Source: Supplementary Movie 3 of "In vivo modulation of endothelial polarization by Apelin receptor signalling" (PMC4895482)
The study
The authors made a transgenic zebrafish line that labels the Golgi apparatus of endothelial cells, the cells lining blood vessels. They use it in living embryos to ask how these cells orient relative to blood flow. A cell is scored as polarized when its Golgi lies upstream of its nucleus with respect to flow.

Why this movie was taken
Blood flow speeds up gradually after the heart starts beating, so the authors also looked at dividing endothelial cells of the dorsal aorta at a time of vigorous flow. Tg(kdrl:NLS-EGFP);Tg(fli1a:B4GALT1-mCherry) embryo, no treatment stated: endothelial nuclei green, endothelial Golgi red. Single-panel confocal time-lapse starting at 30 hours post fertilization. Printed clock (h:min:s) runs from 0:00:00 to 10:20:38; about 54 distinct frames, so roughly 12 min apart if evenly spaced. Scale bar 15 µm. The paper's figures place anterior left and dorsal up; this is not stated for the movie, and flow direction is not marked.

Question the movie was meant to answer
Where does the Golgi lie relative to the nucleus in endothelial cells before and after they divide, and does its position change over time?

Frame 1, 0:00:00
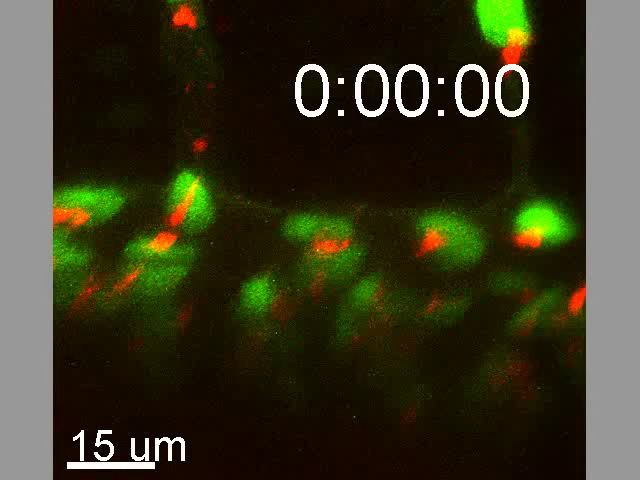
The dorsal aorta runs across the field as a tube of flattened endothelial cells, with two intersegmental vessels rising from its roof between the somites. At 30 hours the heart drives brisk blood flow tailward through the aorta, and the endothelium senses the resulting shear while still growing by division. NLS-EGFP marks each nucleus. B4GALT1-mCherry, a Golgi galactosyltransferase fusion, marks the Golgi, which in interphase is normally a compact ribbon held beside the centrosome by microtubules, so its side of the nucleus reports the cell's axis. Mitosis challenges that axis: in vertebrate cells the Golgi fragments and is shared between daughters, and NLS-EGFP spreads through the cytoplasm once the nuclear envelope breaks down. Each daughter must then rebuild its Golgi and perhaps its orientation.

For now, the clearly resolved aortic cells appear to be in interphase, with bounded nuclei and compact Golgi. The roof cell between the two intersegmental vessels and the cell at the base of the one farther along both carry their Golgi on the same lower flank, toward the presumed head. If anterior is left, as in the paper's figures, that is upstream, so both would score as polarized. Another Golgi lies between overlapping nuclei and cannot be assigned confidently, and deeper cells are too faint to score.

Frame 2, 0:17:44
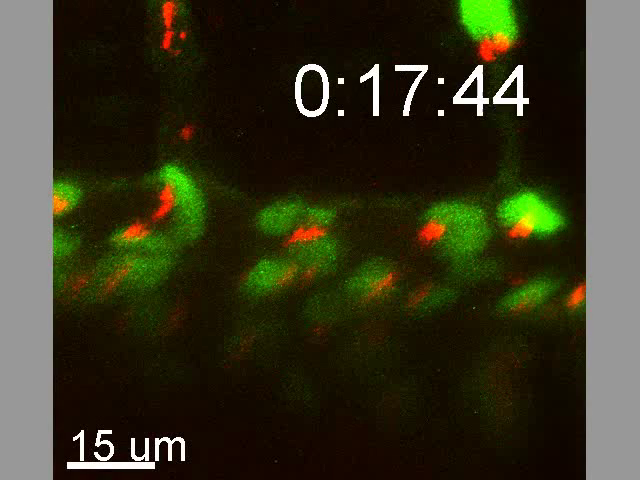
The aortic endothelium holds its axis over these 18 minutes: no clearly resolved cell divides, and the well-resolved roof cells keep a compact Golgi on the presumed upstream flank. The roof cell between the intersegmental vessels now shows its Golgi tucked against a concave headward side of its nucleus, and the nucleus at the base of the headward vessel curves around its Golgi as a crescent. Such hollows are common where the centrosome and Golgi press on a nucleus, so nucleus and Golgi are probably shifting against each other, although a tilted view or an overlapping nucleus could contribute.

In the headward intersegmental vessel, the Golgi higher up is drawn out along the vessel, with small pieces beside it. That fits stretching in a slender cell; without its nucleus in view, it is not evidence of mitosis.

Deeper cells look sharper, probably from a small focal shift. Two of them have Golgi overlapping or tailward of the nucleus, so polarity may not be uniform.

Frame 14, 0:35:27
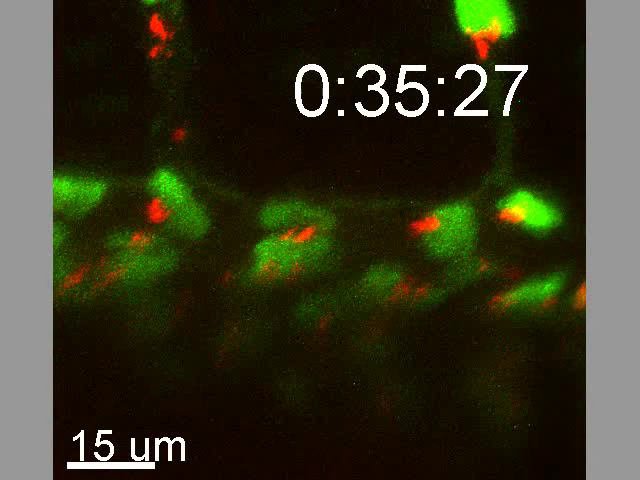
The roof cells of the aorta keep their headward axis while the Golgi shifts around the nucleus within it. In the roof cell between the intersegmental vessels, the Golgi has lengthened and now projects headward from a rounder nucleus, and in the cell under the tailward vessel it has swung from the lower flank toward the nucleus's headward end. If flow runs tailward, both score more clearly as polarized. Microtubules probably keep each Golgi near its centrosome as centrosome and nucleus reposition.

At the base of the headward vessel, the crescent nucleus has opened into an oblique oval and its Golgi has drawn into a compact clump on the same side. The hollow was therefore transient, from either nuclear deformation or changing tilt.

Several deeper Golgi look broken into small pieces, but their nuclei remain bounded where visible, so focus or ribbon remodelling is likelier than mitosis. One still lies tailward of the nearest nucleus, although overlap makes that pairing uncertain.

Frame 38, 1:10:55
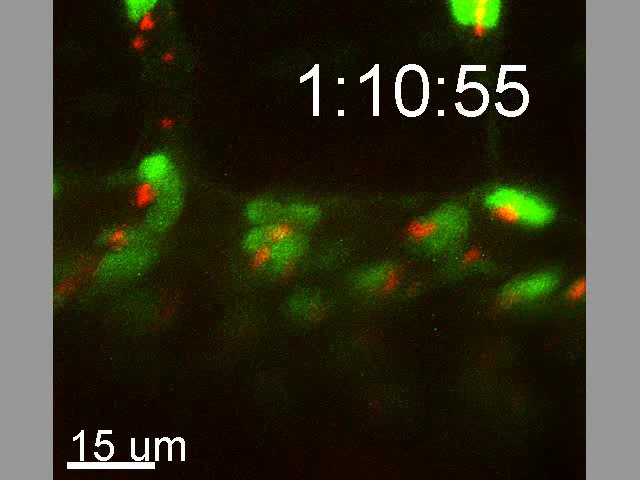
The aortic endothelium stays in interphase, and its Golgi remain mobile around a largely stable axis. In the roof cell between the intersegmental vessels, the Golgi stretched across the nucleus, then gathered again on its headward flank, as expected of a flexible ribbon anchored near the centrosome. Under the tailward vessel, the Golgi has returned to the nucleus's lower flank, so the stronger polarization I noted earlier was not a lasting gain.

At the base of the headward vessel, the nucleus curves around its Golgi again and ends in a bright dorsal knob. The cell may be bending into the vessel mouth, but an overlapping second nucleus could look the same.

One deeper cell now has a compact Golgi on its nucleus's tailward side, strengthening the case for mixed polarity. In the headward intersegmental vessel, the Golgi is in separate pieces below a nucleus just entering view; that nucleus is still bright and bounded, which argues against mitosis.

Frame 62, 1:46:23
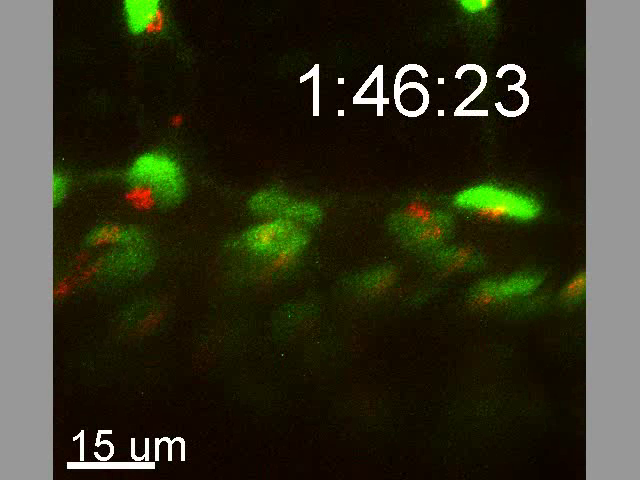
The aortic endothelial cells are still in interphase, but nuclei in the tailward part of the vessel are moving headward relative to their Golgi, weakening their apparent polarity. In the roof cell between the intersegmental vessels, the nucleus slid roughly 4 µm headward while its Golgi advanced little, so the Golgi now lies over the nucleus as two clumps. Under the tailward vessel, the nucleus lengthened and moved a similar distance, leaving its Golgi near mid-nucleus. Cells at the headward end barely shifted, so stage drift cannot explain this; migration against presumed flow, nuclear movement within the cell or local tissue growth could. The axis is therefore less stable than I suggested.

The split Golgi could be early ribbon unlinking before mitosis, but this ribbon has stretched and regathered before, and NLS-EGFP remains nuclear.

At the headward vessel's base, the curved nucleus has rounded up with its Golgi still headward. The nucleus above has moved toward the aorta, and its nearby Golgi pieces have gathered beside it, supporting interphase remodelling there.

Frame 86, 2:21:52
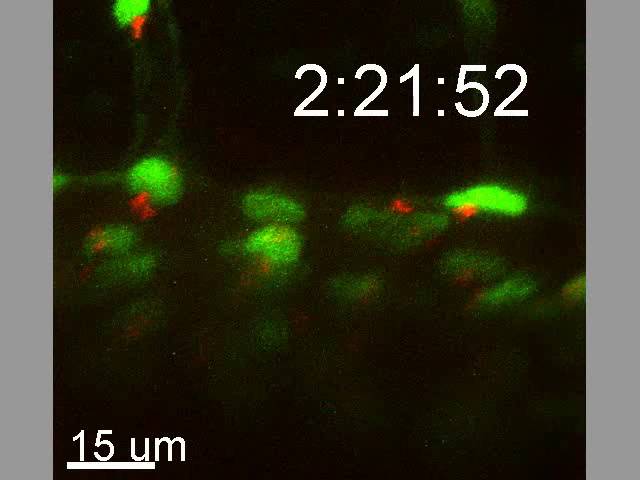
The tailward roof cell regains its headward axis because its Golgi outruns its nucleus. Under the tailward vessel, the nucleus moved about 2 µm headward while its Golgi moved about twice as far, to the nucleus's headward lower flank. The weakening I noted was therefore temporary, fitting a migrating cell whose nucleus and centrosome-Golgi unit advance in alternating steps.

The roof cell between the vessels is changing more. Its dim nuclear signal has spread into a two-lobed profile nearly 20 µm long, with one compact Golgi clump at the notch and the second clump faded. Early mitosis, with NLS-EGFP escaping into the cytoplasm, is possible, but the compact Golgi argues against it; a stretched nucleus or two overlapping nuclei fits as well.

Deep in the headward aorta, one broad nuclear profile now resolves into two. Without a visible mitotic stage, overlapping cells separating are as likely as division. In the headward intersegmental vessel, the Golgi now lies aortaward of its nucleus, upstream if this vessel carries arterial flow.

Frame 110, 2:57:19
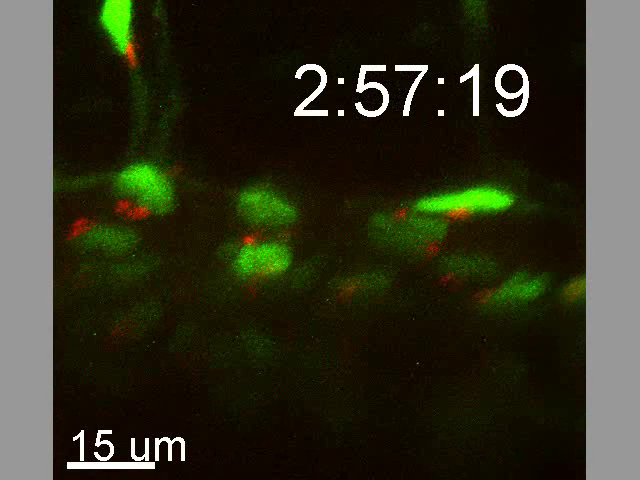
The roof cell between the intersegmental vessels may be entering mitosis. Its dim, two-lobed profile has contracted from nearly 20 to about 13 µm and rounded, and Golgi clumps now lie on opposite sides, one dorsal and headward, the other ventral and tailward. Rounding with Golgi near two separating centrosomes would fit, making division likelier than I judged earlier. Still, I see no chromosomes or clear cytoplasmic spread of NLS-EGFP, and the lower Golgi could belong to a neighbour.

Under the tailward vessel, the nucleus extended about 5 µm at its headward end while its Golgi advanced only about 1 µm, returning to mid-nucleus. That supports alternating nuclear and Golgi steps. In the headward intersegmental vessel, the tapered nucleus moved roughly 4–5 µm aortaward with its Golgi leading, as expected of a migrating cell.

Several deeper cells now show Golgi headward of their nuclei, including one whose Golgi overlapped its nucleus before, so the mixed polarity I noted is partly changeable or was blurred by overlap.

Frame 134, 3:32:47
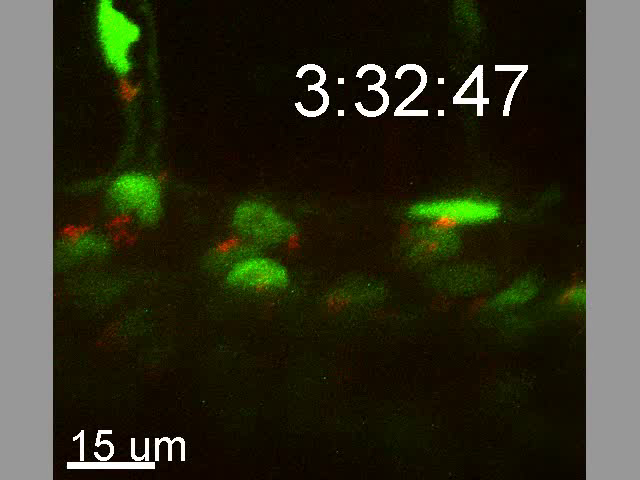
The candidate mitosis in the roof cell between the intersegmental vessels loses support. Its dim profile rounded further, to about 10 µm, and moved a few micrometres tailward over the lower Golgi clump, while the upper clump faded. The opposite-pole arrangement I read as separating centrosomes therefore did not last, and no chromosomes or paired daughters are visible. Nuclear movement or overlapping cells fits at least as well, though diffuse signal in a rounded mitotic cell remains possible.

In the headward intersegmental vessel, the Golgi paused, then advanced several micrometres aortaward. The nucleus followed less far, becoming notched and drawn to a narrow tip behind it. Microtubule pulling and squeezing inside a slender cell could produce that shape.

Between the stacked aortic nuclei, two Golgi clumps now lie about 11 µm apart. The nuclei remain bounded and a third, dim one has become clearer, so separate cells are likelier than mitotic partitioning. At the headward vessel's base, the Golgi has loosened but stays headward. A slight headward, downward shift common to several cells is probably drift or growth.

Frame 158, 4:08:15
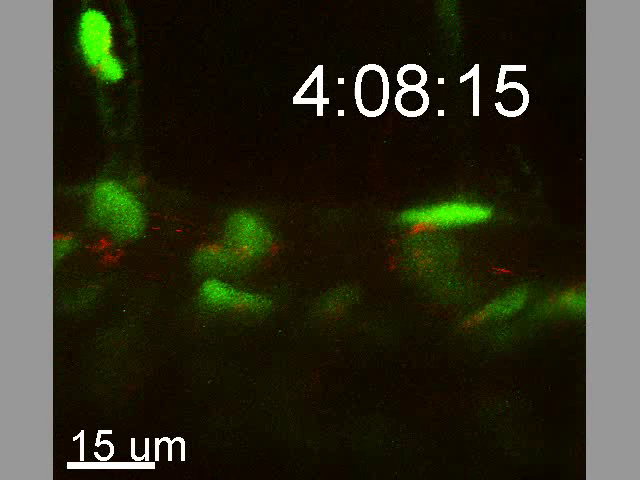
The aortic endothelium still shows no division, and its cells keep shifting nucleus and Golgi in separate steps. Under the tailward vessel, the Golgi held mid-nucleus, then advanced about 4 µm to the headward end while the nucleus moved less than 2 µm. This second Golgi catch-up supports alternating steps.

In the headward intersegmental vessel, the lead reversed. The nucleus pushed several micrometres aortaward alongside its Golgi, then both drew back, leaving the Golgi beside a constricted nucleus. Its aortaward polarity was therefore temporary, perhaps reflecting intermittent migration or vessel movement.

The former mitotic candidate, the dim roof cell, now lies beneath the bright nucleus under the tailward vessel. Its profile is undivided and joined at its ventral-tailward edge by a second dim nucleus that was a separate neighbour before; its Golgi is in faint pieces over it and along its headward edge. Overlap, not division, made the pair.

In the stack of nuclei midway between the vessels, the two upper, dim nuclei overlap with Golgi clumps around them. The brighter nucleus beneath moved headward and ventrally somewhat more than its neighbours and became wedge-shaped, suggesting movement or deformation. A deeper tailward cell has its Golgi clearly at its headward tip. Thin streaks in the lumen may be moving particles, so I do not score them as Golgi.

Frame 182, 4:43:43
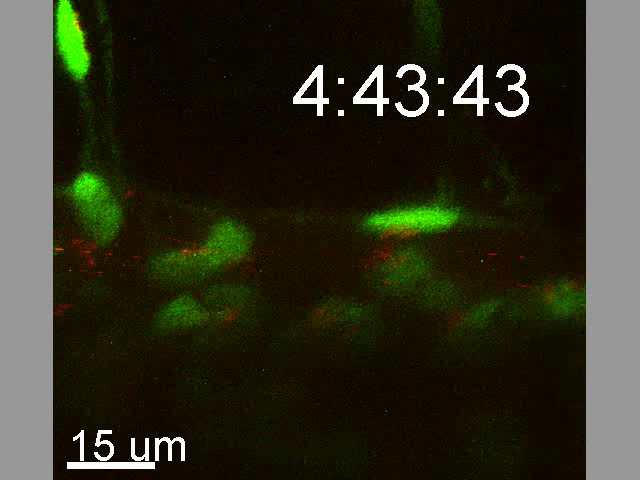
The aortic cells remain in interphase, and several nuclei advance headward faster than their Golgi. The whole field, vessel walls included, drifted about 3 µm headward, so only movement beyond that counts. Under the tailward vessel, the nucleus gained another 2–3 µm while its Golgi moved only with the tissue, slipping back toward mid-nucleus. This repeats the alternating advance. Between the vessels, the lower of the two overlapping nuclei also moved about 2–3 µm headward, leaving the Golgi clump nearer the notch between them.

The bright nucleus beneath moved still farther and shortened, while a dim nucleus became visible beside its retreating tailward end. With no condensed chromosomes or NLS-EGFP spread seen, an overlapping neighbour uncovered is likelier than a daughter. The nearby Golgi could belong to either, so I leave both unscored.

In the headward intersegmental vessel, the nuclear constriction relaxed and the Golgi now lies along the upper nucleus, away from the aorta. At that vessel's base, the Golgi loosened further yet stayed on its usual flank.

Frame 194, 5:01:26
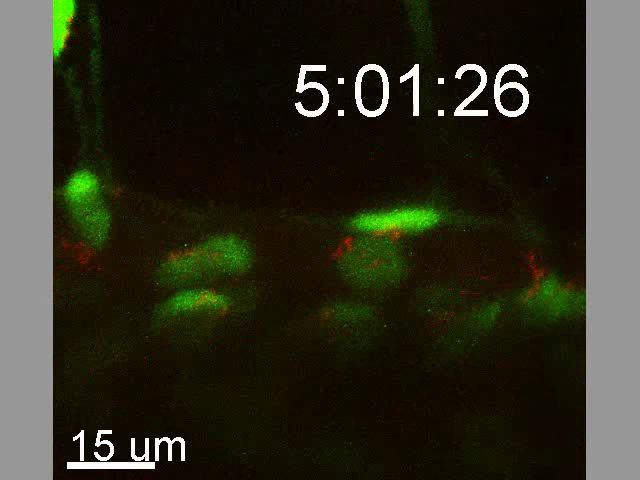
The dim roof cell beneath the bright nucleus under the tailward vessel again looks like possible mitotic rounding. This is the same cell I considered at about three hours, which has since slid beneath its brighter neighbour without dividing. Its irregular profile has become an even disc about 12 µm wide, displaced roughly 3–4 µm headward beyond the tissue's ~2 µm drift. Its probable Golgi is split between pieces on the headward-dorsal edge and faint specks over the disc. Rounding with NLS-EGFP spread through the cytoplasm could look like this, but so could an interphase nucleus turning face-on or coming into focus. I see no chromosomes, some Golgi remains clumped, and this profile has rounded before and then lost that shape, so interphase is likelier.

The bright nucleus above moved mostly with the tissue, keeping its Golgi near mid-nucleus. In the deep cell farthest tailward, a strand of Golgi now extends several micrometres headward and dorsally, supporting headward polarity, though sharper focus may contribute. At the headward vessel's base, the nucleus is pinched between its dorsal knob and lower lobe, consistent with squeezing into the vessel mouth or two overlapping nuclei; its Golgi stays headward.

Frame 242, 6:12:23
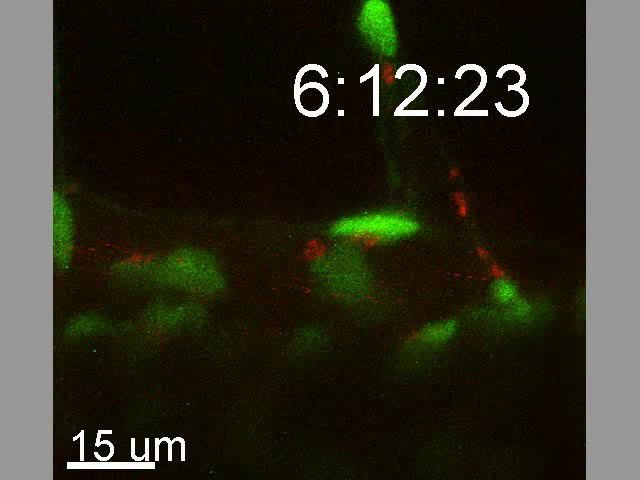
The deep cell farthest tailward is stretching its Golgi along the faint tailward wall of the nearby intersegmental vessel, probably while sending a process toward it. Its Golgi first moved ahead of the nucleus, then lengthened from about 7 to 19 µm and separated into beads and finally two groups. The nucleus became compact and now meets the lower group, so the unit still points headward and dorsally. Microtubule-based stretching in a slender process fits; early mitotic unlinking is possible, but NLS-EGFP remains nuclear.

In the tailward intersegmental vessel, a nucleus entered behind its Golgi, and both moved roughly 6–8 µm aortaward in 18 minutes, as expected of a migrating cell.

The disc-shaped mitotic candidate loses support: after 70 minutes it has not divided and looks irregular, with a compact Golgi clump at its headward-dorsal edge. Between the vessels, the lower nucleus slid far headward of its dim neighbour, leaving Golgi beside the latter. An uncovered neighbour remains likelier than a daughter, since no mitotic figure appeared.

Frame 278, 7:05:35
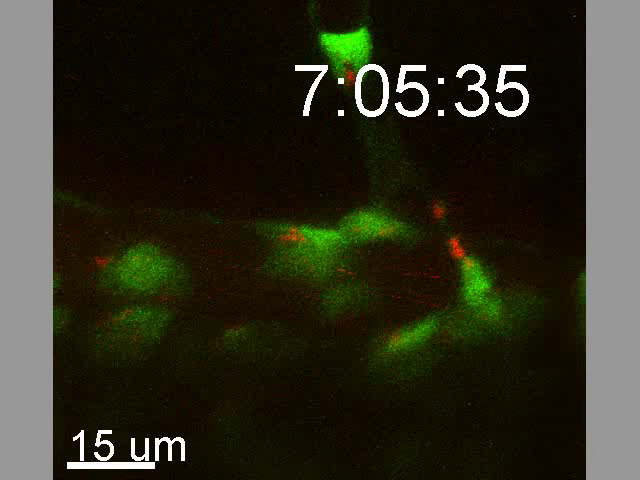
The roof cell under the tailward vessel is dividing, the first convincing mitosis here. Its bright nucleus shortened from about 15 to 11 µm; then, within 18 minutes, NLS-EGFP dimmed and filled a tapered profile over 20 µm long, as expected when the nuclear envelope breaks down and the reporter spreads through the cytoplasm. The cell now pinches into headward and tailward halves, consistent with late mitosis or cytokinesis along the vessel. Its compact Golgi, beneath mid-nucleus until just before, dispersed into a faint haze with the envelope's loss, fitting mitotic fragmentation. Faint Golgi signal marks the tailward half; the headward clump probably belongs to the underlying disc-shaped cell, which already carried one there, so neither daughter can be scored yet.

In the deep tailward cell, the nucleus briefly pinched into two bounded lobes, then rejoined as one stretched profile reaching up behind its shortened Golgi beads. Without reporter spread, squeezing during migration, or an overlapping neighbour, fits better than division. In the tailward intersegmental vessel, the nucleus has become cupped below a rounded dark space, probably an opening lumen, with its Golgi still aortaward. Tissue drifted several micrometres headward.

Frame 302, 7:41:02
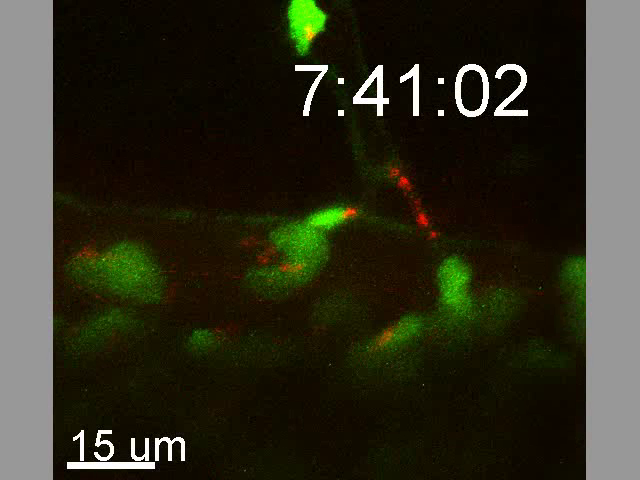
The roof cell under the tailward vessel has completed nuclear division, and its daughters appear to start with opposite polarity. The tailward daughter is clearest: within 18 minutes NLS-EGFP concentrated again into a slender nucleus about 7 µm long, showing the envelope had resealed, and a compact Golgi formed at its tailward tip, where it stayed 18 minutes later. If flow runs tailward, this daughter is unpolarized. The headward daughter's bounded nucleus has scattered Golgi pieces on its headward-ventral side, so it would score as polarized, though overlap with the disc-shaped cell leaves that provisional. Golgi rebuilding around centrosomes left at opposite spindle poles would explain this mirror arrangement.

The deep tailward cell's Golgi drew out again to about 13 µm and reached the intersegmental vessel base, leaving its shortened nucleus 4–5 µm behind, so stretching recurs in interphase. In that vessel, the cupped nucleus lengthened, then withdrew dorsally with its Golgi, interrupting its aortaward advance.

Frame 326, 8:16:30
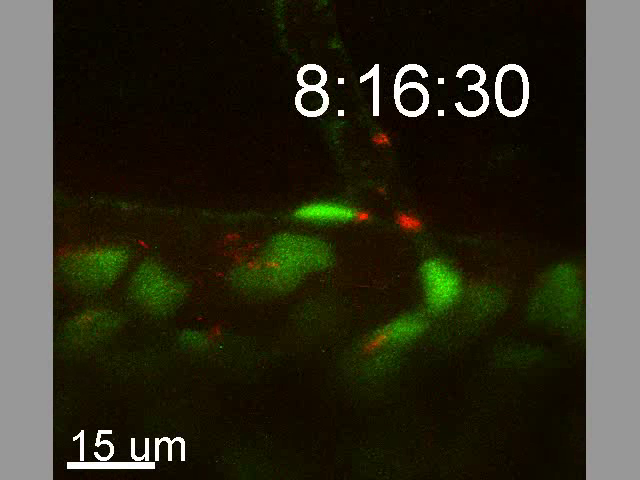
The tailward daughter keeps its Golgi on the presumed downstream side, so about 53 minutes after its nucleus re-formed it still has not regained polarity. Its nucleus grew steadily from about 7 to 10.5 µm and flattened along the aortic roof, as expected when a cell respreads after division. Its headward end moved only with tissue drift, while the tailward end and Golgi gained a few micrometres toward the vessel mouth. The headward daughter cannot be separated from the underlying cell; scattered Golgi pieces there remain mainly headward.

The deep tailward cell's beaded Golgi lengthened to about 17 µm, then broke apart: most gathered near the vessel base ahead of its nucleus, leaving a piece about 15 µm up the wall. Strand retraction fits, though that piece could belong to another cell.

Farther headward, one broad nuclear profile resolved into two bounded nuclei. With no mitotic figure seen, separating overlapped cells are likelier than daughters. The intersegmental vessel's nucleus withdrew dorsally out of view.

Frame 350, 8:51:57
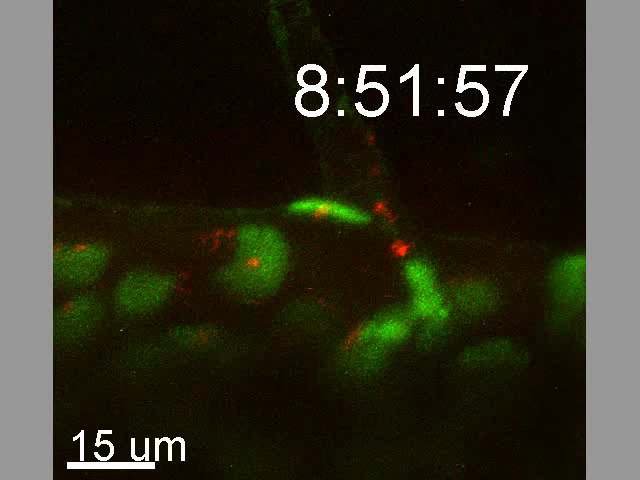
The tailward daughter is now shifting its Golgi back toward the upstream side, about 90 minutes after its nucleus re-formed. The Golgi moved about 7 µm headward, in a step of about 4 µm from the tailward tip to beneath the tailward part of the nucleus and a shorter one of about 2.5 µm to mid-nucleus. Tissue drift explains only 2–3 µm of the total. The nucleus meanwhile spread from 10.5 to nearly 14 µm, mostly tailward, and did not follow the drift, so true Golgi transport and the lagging, lengthening nucleus both contribute. Microtubules probably carry the centrosome-Golgi unit around the nucleus. The cell is not yet polarized, and whether flow guides this move cannot be told here. A fresh Golgi clump beyond its tailward tip probably belongs to a vessel-base cell, though a shed fragment is possible.

The deep tailward cell's Golgi withdrew about 4 µm from the vessel base, narrowing the gap to its lengthened nucleus.

The headward daughter still overlaps its neighbour: scattered Golgi stays headward, while a compact clump still lies over the merged nuclear profile, leaving its score provisional.

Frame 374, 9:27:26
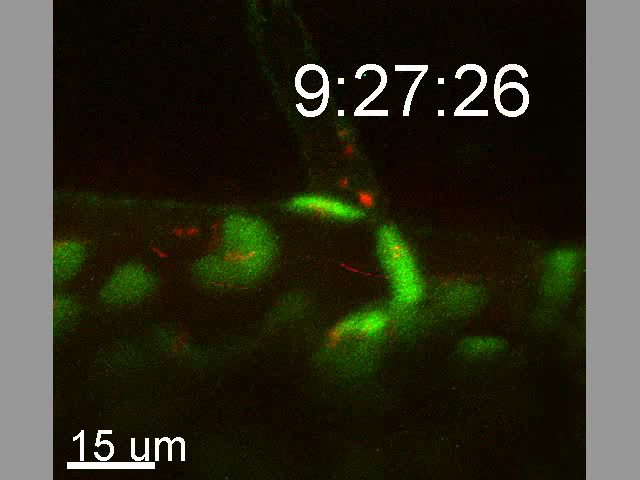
The tailward daughter has paused halfway through reorienting: about two hours after its nucleus re-formed, its Golgi still lies near mid-nucleus, now drawn into a fainter streak along it. The nucleus has shortened slightly, from nearly 14 to about 12.5 µm, and both lag the roughly 2–3 µm headward tissue drift, so the headward Golgi transport I described has stalled, and the cell still does not score as polarized. Centrosome repositioning may be slow or intermittent after division, although overlap in this flattened cell could hide small shifts.

The deep tailward cell shows the opposite step. Its nucleus advanced about 7 µm toward the vessel base beyond drift, first meeting its Golgi and then passing under it, leaving dim pieces over its leading part. Alternatively, its compact Golgi may have run ahead to join the bright vessel-base clump.

Around the headward daughter, Golgi now streaks across a headward-facing nuclear notch, supporting upstream orientation, but the overlapping cell still prevents assignment. Thin curved streaks in the lumen are probably passing particles.

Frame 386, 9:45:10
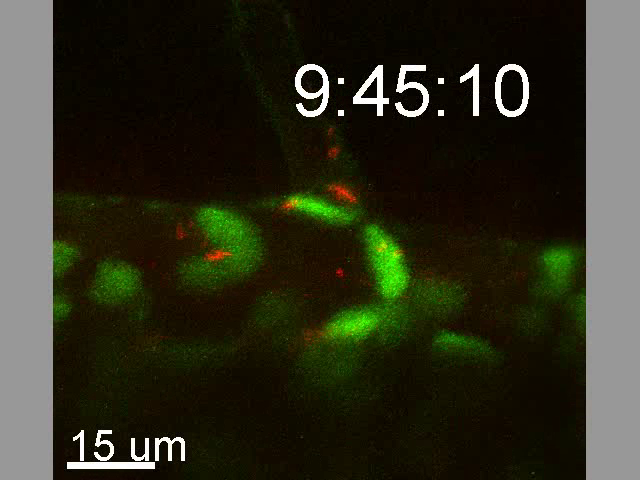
The tailward daughter has completed its turn: about 2 h 20 min after its nucleus re-formed, its Golgi sits at the nucleus's headward tip. If flow runs tailward, it now scores as polarized, reversing its orientation just after division. The Golgi moved about 5 µm headward, roughly twice the tissue drift, while the nucleus lagged the drift and so slipped tailward relative to the tissue. Both movements probably contribute, with microtubules likely pulling the centrosome-Golgi unit forward. The halt I described was thus a pause. Flow may guide the turn, but this movie has no no-flow comparison.

Around the headward daughter, the nuclear notch deepened and a compact Golgi clump now lies within it, with fainter pieces farther headward. This strengthens upstream orientation, though overlap still leaves its owner uncertain.

The bright vessel-base Golgi lengthened and now lies above the daughter's nucleus, separate from its headward Golgi, so it probably belongs to another cell. The deep tailward cell moved mainly with the tissue, keeping dim Golgi pieces over its leading part.

